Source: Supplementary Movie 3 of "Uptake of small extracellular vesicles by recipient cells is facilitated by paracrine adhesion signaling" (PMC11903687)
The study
The authors collect small extracellular vesicles (sEVs) released by human tumour cells, add them to living normal human cells, and use single-particle and super-resolution imaging to study how the vesicles interact with and enter these cells.

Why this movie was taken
It is one of a set pairing single vesicles with markers of different endocytic routes. The recipient is a living PZ-HPV-7 cell (normal human prostate epithelium), imaged by TIRF at its basal plasma membrane. Green: PALM reconstruction of LAMP-2C-mEos4b, used as a marker for clathrin-independent endocytosis. Magenta: sEVs carrying CD63-Halo7 labelled with SF650T; the matching figure set uses sEVs from PC-3 prostate cancer cells. No inhibitor is mentioned. Single merged panel. Raw data were taken at 200 frames/s; each green image pools 1002 raw frames (about 5 s), advancing 30 ms per step, so green changes are smoothed over time. Magenta is averaged over 6 raw frames (30 ms). Replayed at 30 Hz, about real time. The white scale bar's length is not stated. Yellow arrowheads were added by the authors.

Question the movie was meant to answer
How are the vesicles positioned relative to LAMP-2C-labelled membrane regions, and does this change over time?

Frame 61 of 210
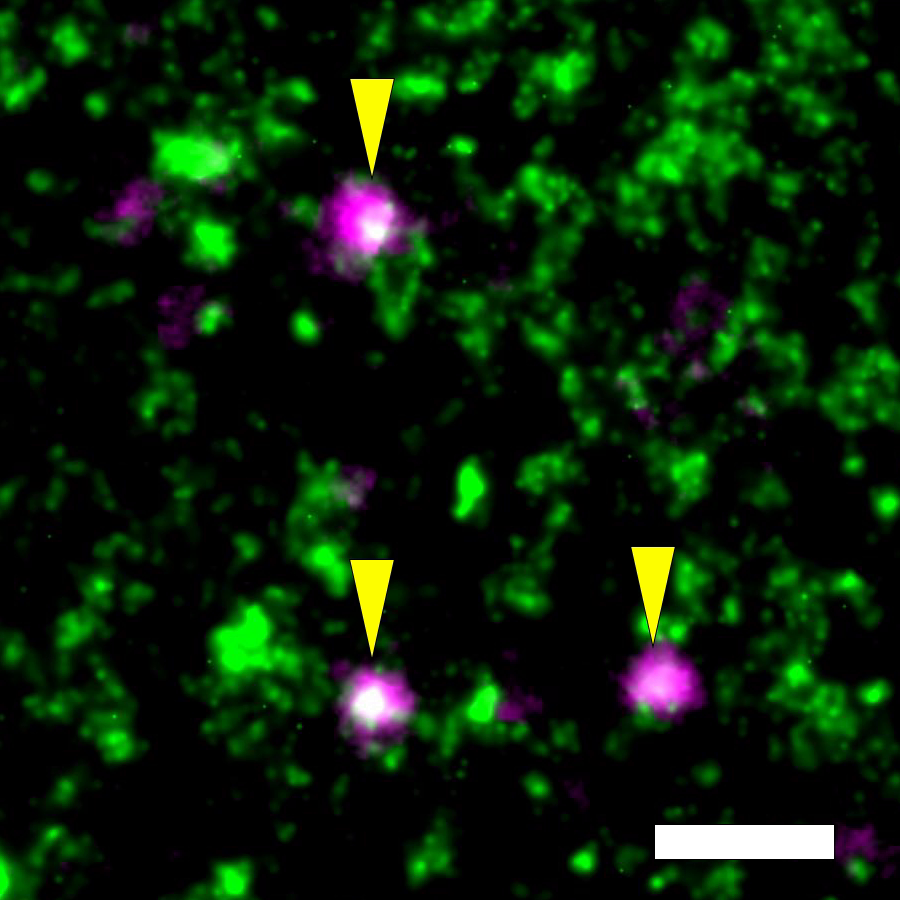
The recipient is a prostate epithelial cell seen at its basal membrane, where vesicles shed by tumour cells, about 100 nm across in general and carrying the tetraspanin CD63, can dock from the narrow gap between cell and glass. Vesicles of this kind generally attach through adhesion molecules such as integrins, and the cell may then wrap them in membrane and pinch them off. LAMP-2C, a transmembrane glycoprotein best known from lysosomes, also visits the cell surface, and here it marks a route that does not need clathrin. The experiment asks whether vesicles sit at LAMP-2C-rich sites, and for how long.

The cell's LAMP-2C is unevenly distributed, in compact dense clusters and looser, sometimes ring-like patches separated by sparse membrane. The three marked vesicles already overlap it, each differently: the lower-left one is nearly centred on a dense cluster, the upper one overlaps off-centre beside an elongated patch, and the lower-right one overlaps weaker signal with clusters at its edge. Fainter CD63 signals mostly lie beside LAMP-2C, so association is not uniform.

Each vesicle is blurred beyond its true size, and TIRF also reaches shallow organelles, so overlap shows proximity, not uptake. The roughly 5 s LAMP-2C pooling also hides brief encounters.

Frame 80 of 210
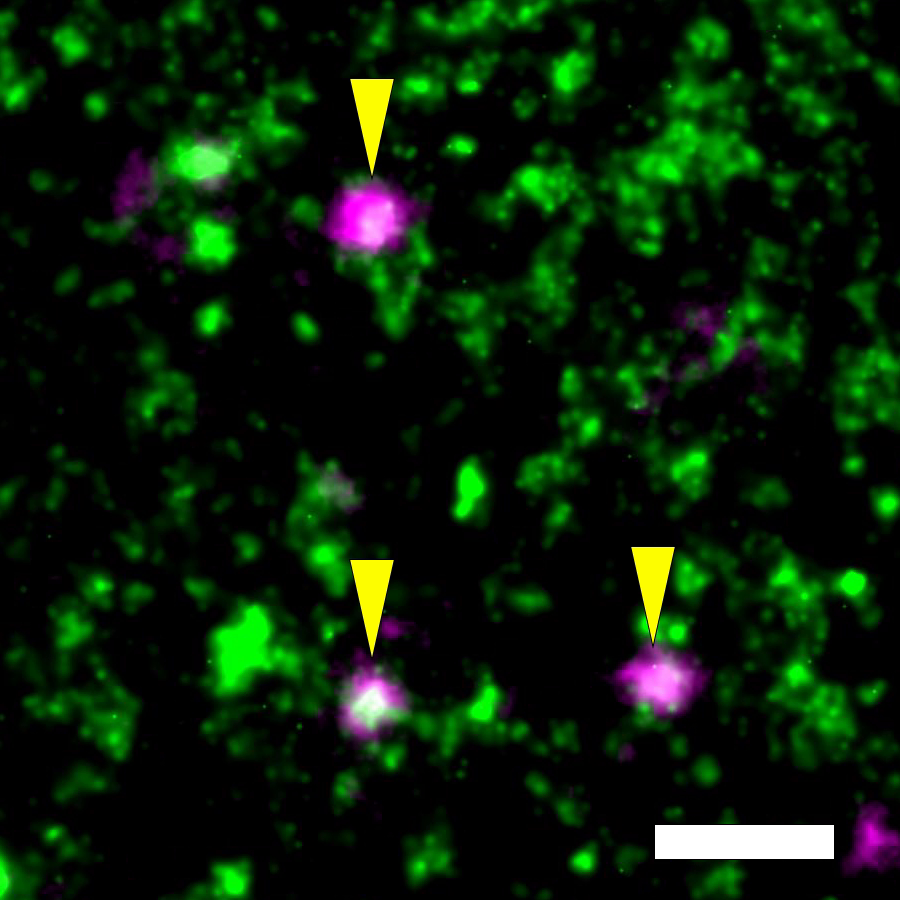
The three marked vesicles stay held on the membrane through this interval of about 0.6 s, each keeping its place beside or over the same LAMP-2C. A freely diffusing 100 nm particle would typically leave its site well within that time, so they are probably tethered, perhaps by integrins or already in a shallow membrane pocket; neither is resolved here. The lower-left vesicle remains centred on dense LAMP-2C. The upper one overlaps a little less LAMP-2C than before, while the elongated patch beside it persists.

The fainter CD63 signals behave differently: the one beside the small cluster between the two lower vesicles fades within about 0.3 s, and others flicker or shift, which fits weakly bound or out-of-focus vesicles, or simply dim label.

Most LAMP-2C clusters hold their shape, but a loose patch between the lower vesicles shrinks to a small remnant. Because successive images share about 5 s of localizations, this probably reflects older detections dropping out, not sudden internalization. No vesicle visibly enters the cell.

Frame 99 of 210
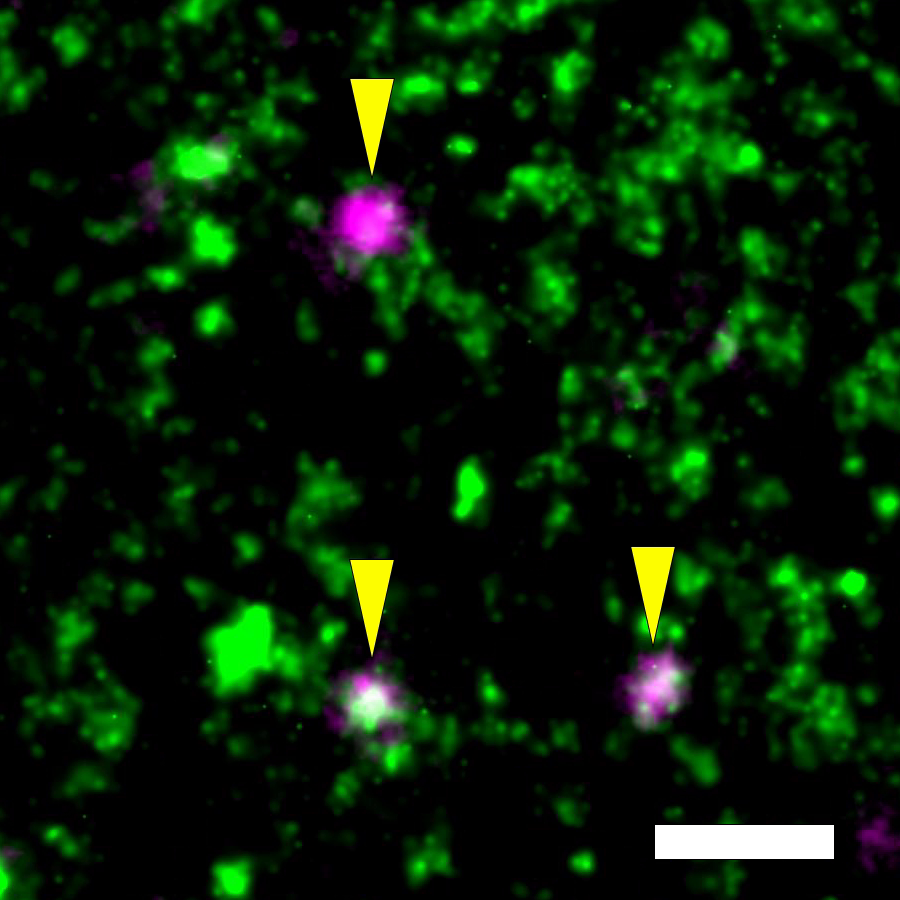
The three marked vesicles stay bound to the basal membrane for another 0.6 s, so each has now held its site for more than a second, which strengthens the case for tethering. Their relation to LAMP-2C still differs. The lower-left vesicle stays over its dense cluster, the upper one now lies mostly beside the elongated patch with little LAMP-2C under its centre, and the lower-right one still overlaps weaker LAMP-2C. Its CD63 outline stretches and then shrinks, probably from few detected photons or slight movement on its tether; one smaller image does not show uptake.

A dim vesicle over the loose patch above the lower-left one brightens and fades repeatedly at one spot, and is missing at the end. It may be loosely held and moving in depth, or only weakly labelled.

The cluster between the lower vesicles dwindles gradually while most others persist. LAMP-2C could be dispersing there, but pooled detections cannot date its loss.

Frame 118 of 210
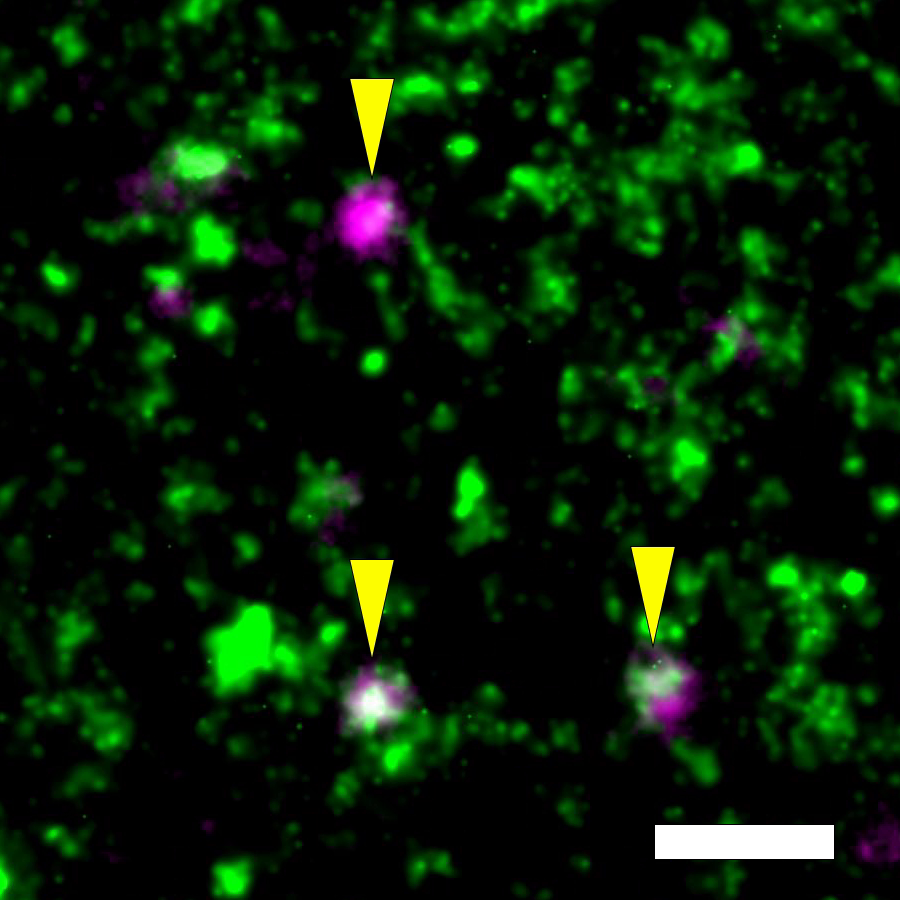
The marked vesicles remain tethered for another 0.6 s, while LAMP-2C around them keeps rearranging, so stable attachment does not seem to require a fixed LAMP-2C platform. The lower-left vesicle stays on its dense cluster. The upper vesicle holds its place although the nearest part of the adjoining elongated patch thins. The lower-right vesicle shows opposite trends: LAMP-2C under it strengthens by roughly a quarter while its CD63 dims, ending briefly off to one side. The CD63 change could be bleaching, sparse photons or movement on a flexible tether, and shows neither release nor uptake; the LAMP-2C gain needs new detections there, not just a dimmer vesicle uncovering the patch.

The dim vesicle over the loose patch reappears almost at once at the same site and flickers there, so its earlier absence was not lasting departure.

Between the vesicles, a compact LAMP-2C cluster gradually gains a diffuse extension. Newly detected molecules must be entering the pooled image there, perhaps through lateral spread, local delivery or delayed mEos4b photoconversion; the movie cannot separate these.

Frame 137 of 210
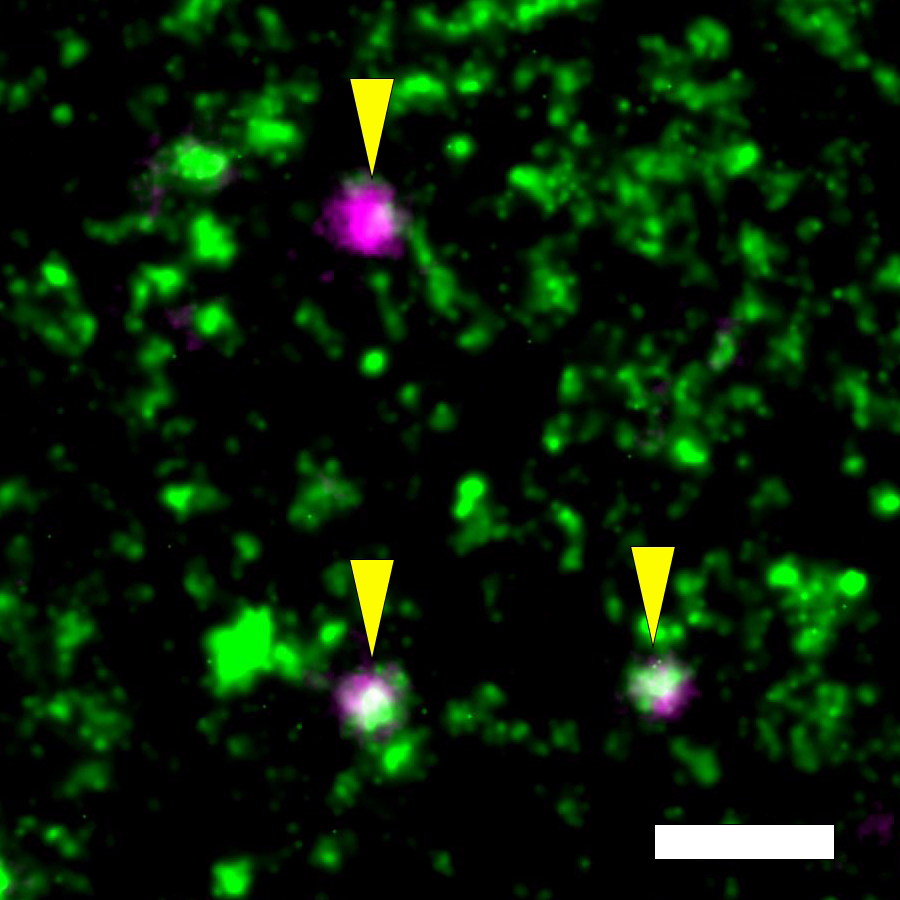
The marked vesicles remain tethered for another 0.6 s while LAMP-2C is lost under one, gained under another, and assembles away from any. Under the upper vesicle LAMP-2C falls to its lowest level, no higher than in typical neighbouring membrane, about halfway through the interval, then begins to return along one edge. The vesicle does not shift, so its hold does not appear to depend on dense detected LAMP-2C beneath it. CD63 in the lower-right vesicle swings back over its LAMP-2C patch within about 0.1 s, so its offset was transient, but its dimming persists. The patch there becomes brighter and more compact, perhaps because LAMP-2C is gathering, though repeated detection of the same mEos4b molecules could also brighten it. The lower-left vesicle stays on its cluster.

Away from the vesicles, toward the middle of the field from the lower-right one, a small LAMP-2C spot grows into a curved strand with no CD63 signal on it. LAMP-2C therefore reorganizes without a visible vesicle, so a gain beneath one need not be a response to it.

The dim vesicle on the loose patch flickers in place and is barely detectable at the end. No uptake is visible.

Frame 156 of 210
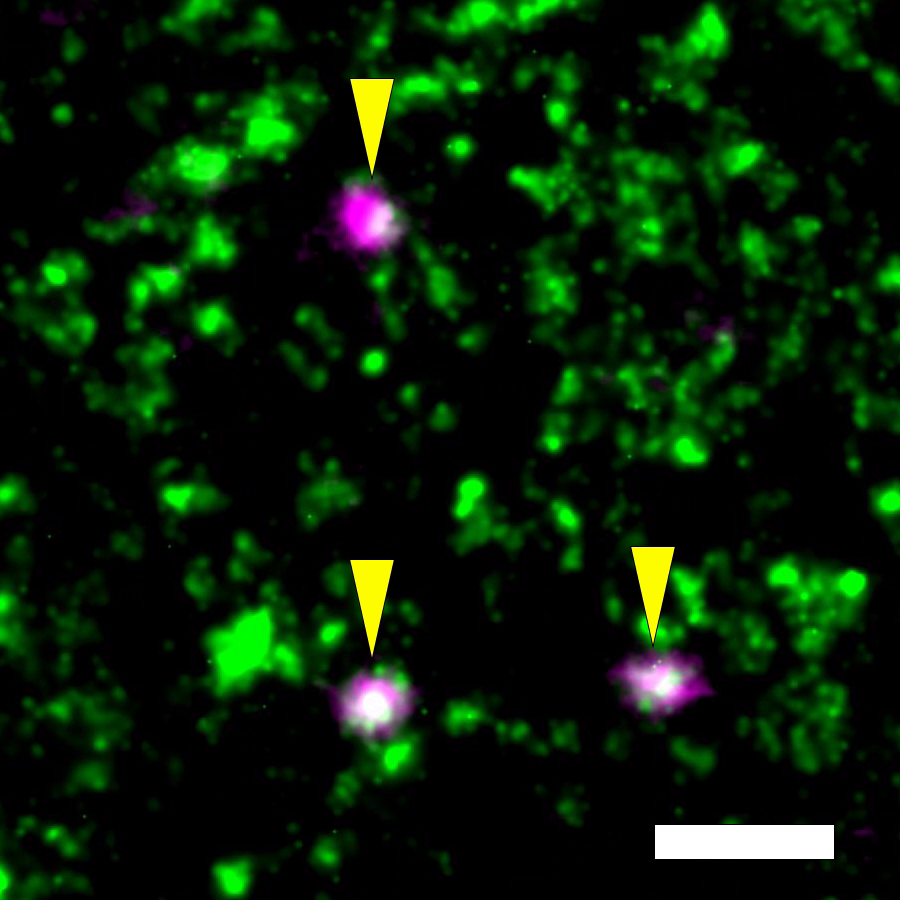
The three marked vesicles stay tethered for another 0.6 s, now about 3 s in all, and LAMP-2C reassembles at the upper one: the signal under it about doubles, rising fastest over about 0.2 s midway through the interval, as a compact cluster forms against one side of the vesicle. The older strand beside it thins further, so the cell's LAMP-2C here is being replaced rather than simply lost. New molecules gathering at the docking site, or repeated detection of a few mEos4b molecules, would both produce this. The lower-left vesicle stays centred on its cluster, although its CD63 settles at a lower level. CD63 in the lower-right vesicle dims, then recovers and spreads sideways within about 0.2 s, so a brief dimming alone does not mean uptake.

Left of the upper vesicle, LAMP-2C extends from a dense cluster and a looser patch widens. The dense cluster carries faint CD63 that brightens briefly and then fades, with another diffuse signal flickering beside it; whether one vesicle moves between them is unclear. The looser patch grows with little CD63 on it, again suggesting LAMP-2C remodels independently of vesicles. Pooling still makes LAMP-2C look steadier than it may be.

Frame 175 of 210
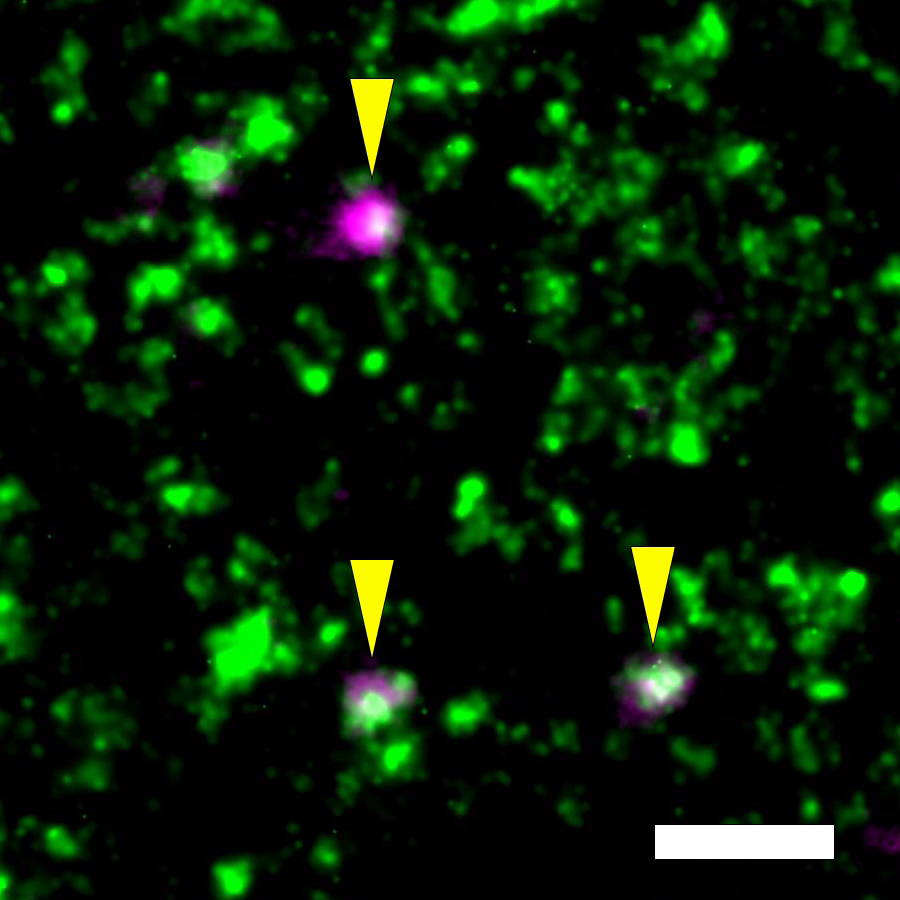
The marked vesicles remain tethered, now for more than 3 s of observation, while the cell's LAMP-2C keeps reorganizing around them. CD63 in the lower-left vesicle dims within 0.1 s, partly recovers, then ends weaker and patchy over a persistent LAMP-2C cluster. The lower-right vesicle fluctuates similarly. Movement on a tether, bleaching or few detected photons would explain both; neither shows uptake. The upper vesicle stays bright, and the LAMP-2C cluster newly gathered against its side holds.

Below and left of the upper vesicle, a compact LAMP-2C spot builds up at the end of a faint strand over about 0.5 s, without visible CD63. It gains in many steps rather than one flash, which fits molecules being confined or delivered there, though repeated blinking of a few mEos4b molecules remains possible.

Faint CD63 comes and goes over the dense cluster farther left, perhaps a loosely held vesicle. The loose patch above the lower-left vesicle shrinks to a remnant, and the looser patch that had widened contracts, though pooling cannot date those losses.

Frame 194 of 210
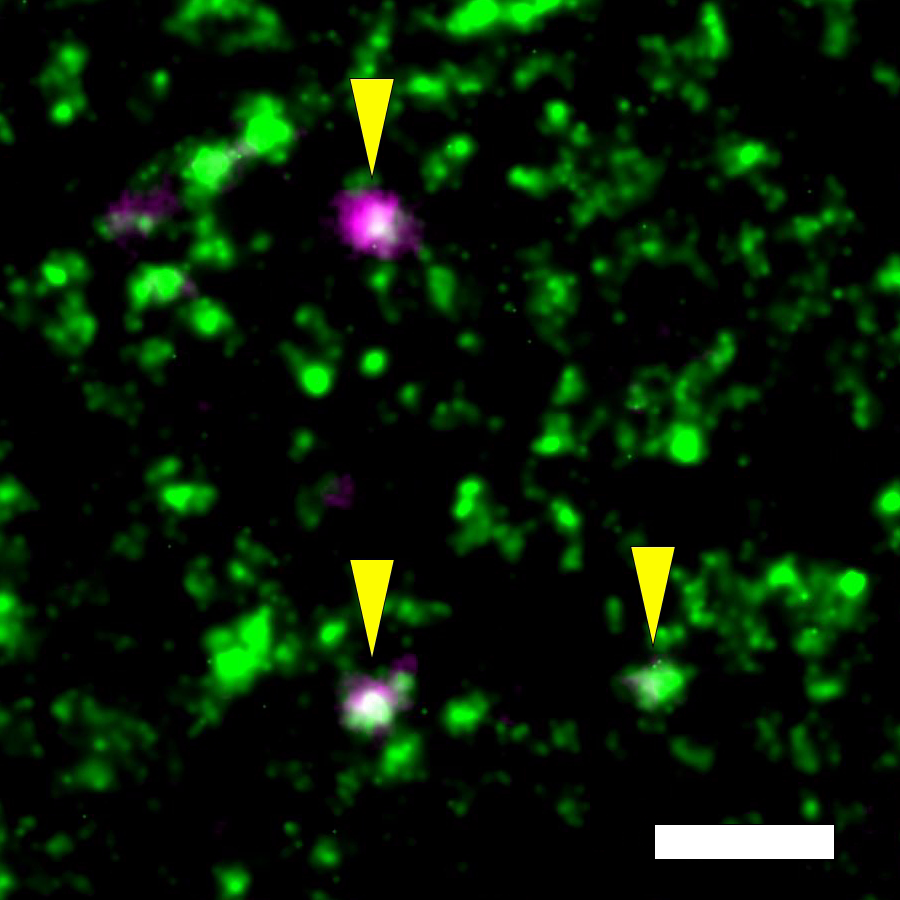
The marked vesicles remain at their sites for another 0.6 s, but two of them now behave differently. The lower-left vesicle's recent weakening was at least partly reversible: its CD63 recovers within about 0.3 s into a compact signal over the same LAMP-2C cluster, so it had not been taken up or released. CD63 in the lower-right vesicle instead drops by more than half within about 0.15 s, roughly midway through the interval, and stays low to the end, while the LAMP-2C patch beneath it does not change. Such a sharp fall fits bleaching of one or a few remaining dyes, but a vesicle moving away from the glass, inward or into the medium, would also dim; the movie cannot tell these apart. The upper vesicle stays bright, with LAMP-2C still overlapping one side as the short strand below it fades.

The dim vesicle above the lower-left one reappears beside the shrunken remnant of its loose LAMP-2C patch, so its visits do not require an extensive patch. Farther left, CD63 appears beside and between dense clusters at once, suggesting several weak vesicles or fast movement.

Elsewhere, LAMP-2C thins in a broad network, while a short strand extends above the lower-left vesicle, without CD63. The cell is probably remodelling this membrane independently of docking, although pooling obscures the timing.

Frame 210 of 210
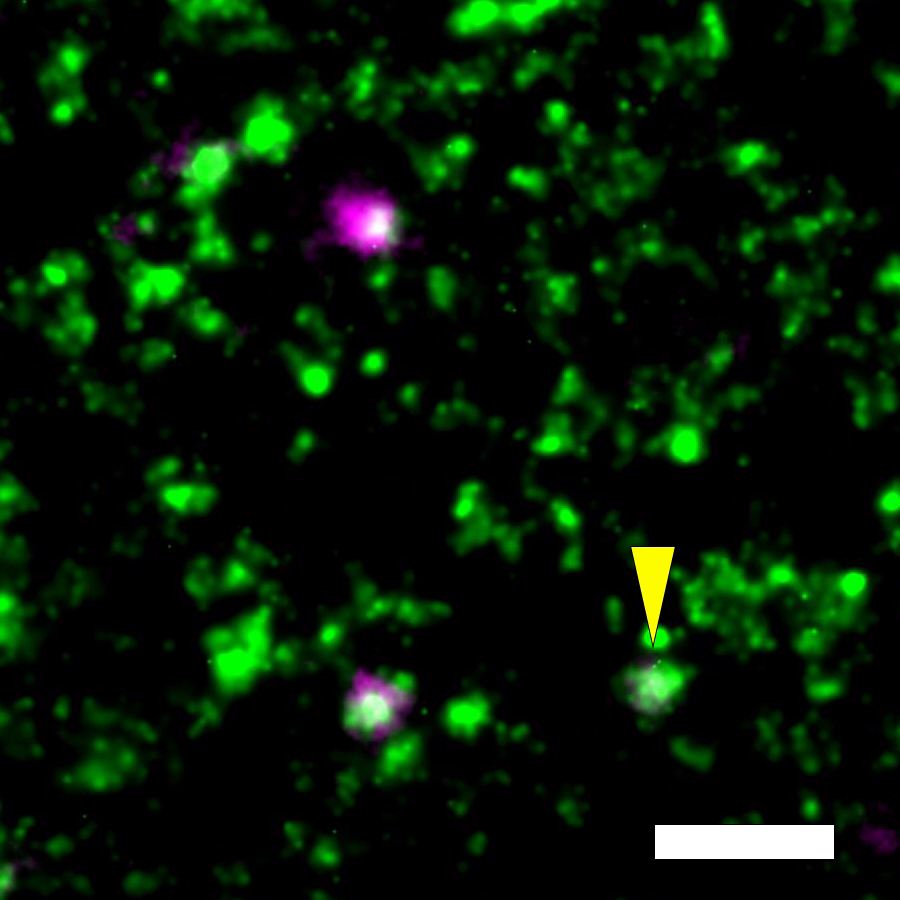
The three marked vesicles are still detected at their sites through the last half second, extending observed tethering to about 4.5 s with no visible uptake. Two lose their arrowheads at the end, but their CD63 persists. In the lower-left vesicle it fades and recovers within about 0.3 s, ending irregular over the same LAMP-2C cluster. The lower-right vesicle does not regain its earlier brightness: its CD63 nearly vanishes, flares briefly and ends faint over a LAMP-2C patch that persists, while a small LAMP-2C spot strengthens beside it. Its return at the same place argues that the vesicle had not left, but its label is now near the detection limit. The upper vesicle keeps LAMP-2C along one side.

The faint vesicle above the lower-left one briefly reappears, then is undetectable; its LAMP-2C remnant has also gone. Weak CD63 farther left still flickers around dense clusters.

Stable docking near LAMP-2C fits a clathrin-independent route but does not establish entry by it. Chance overlap in LAMP-2C-rich membrane remains possible, and pooling for slightly longer than the whole observed period makes LAMP-2C association look steadier.

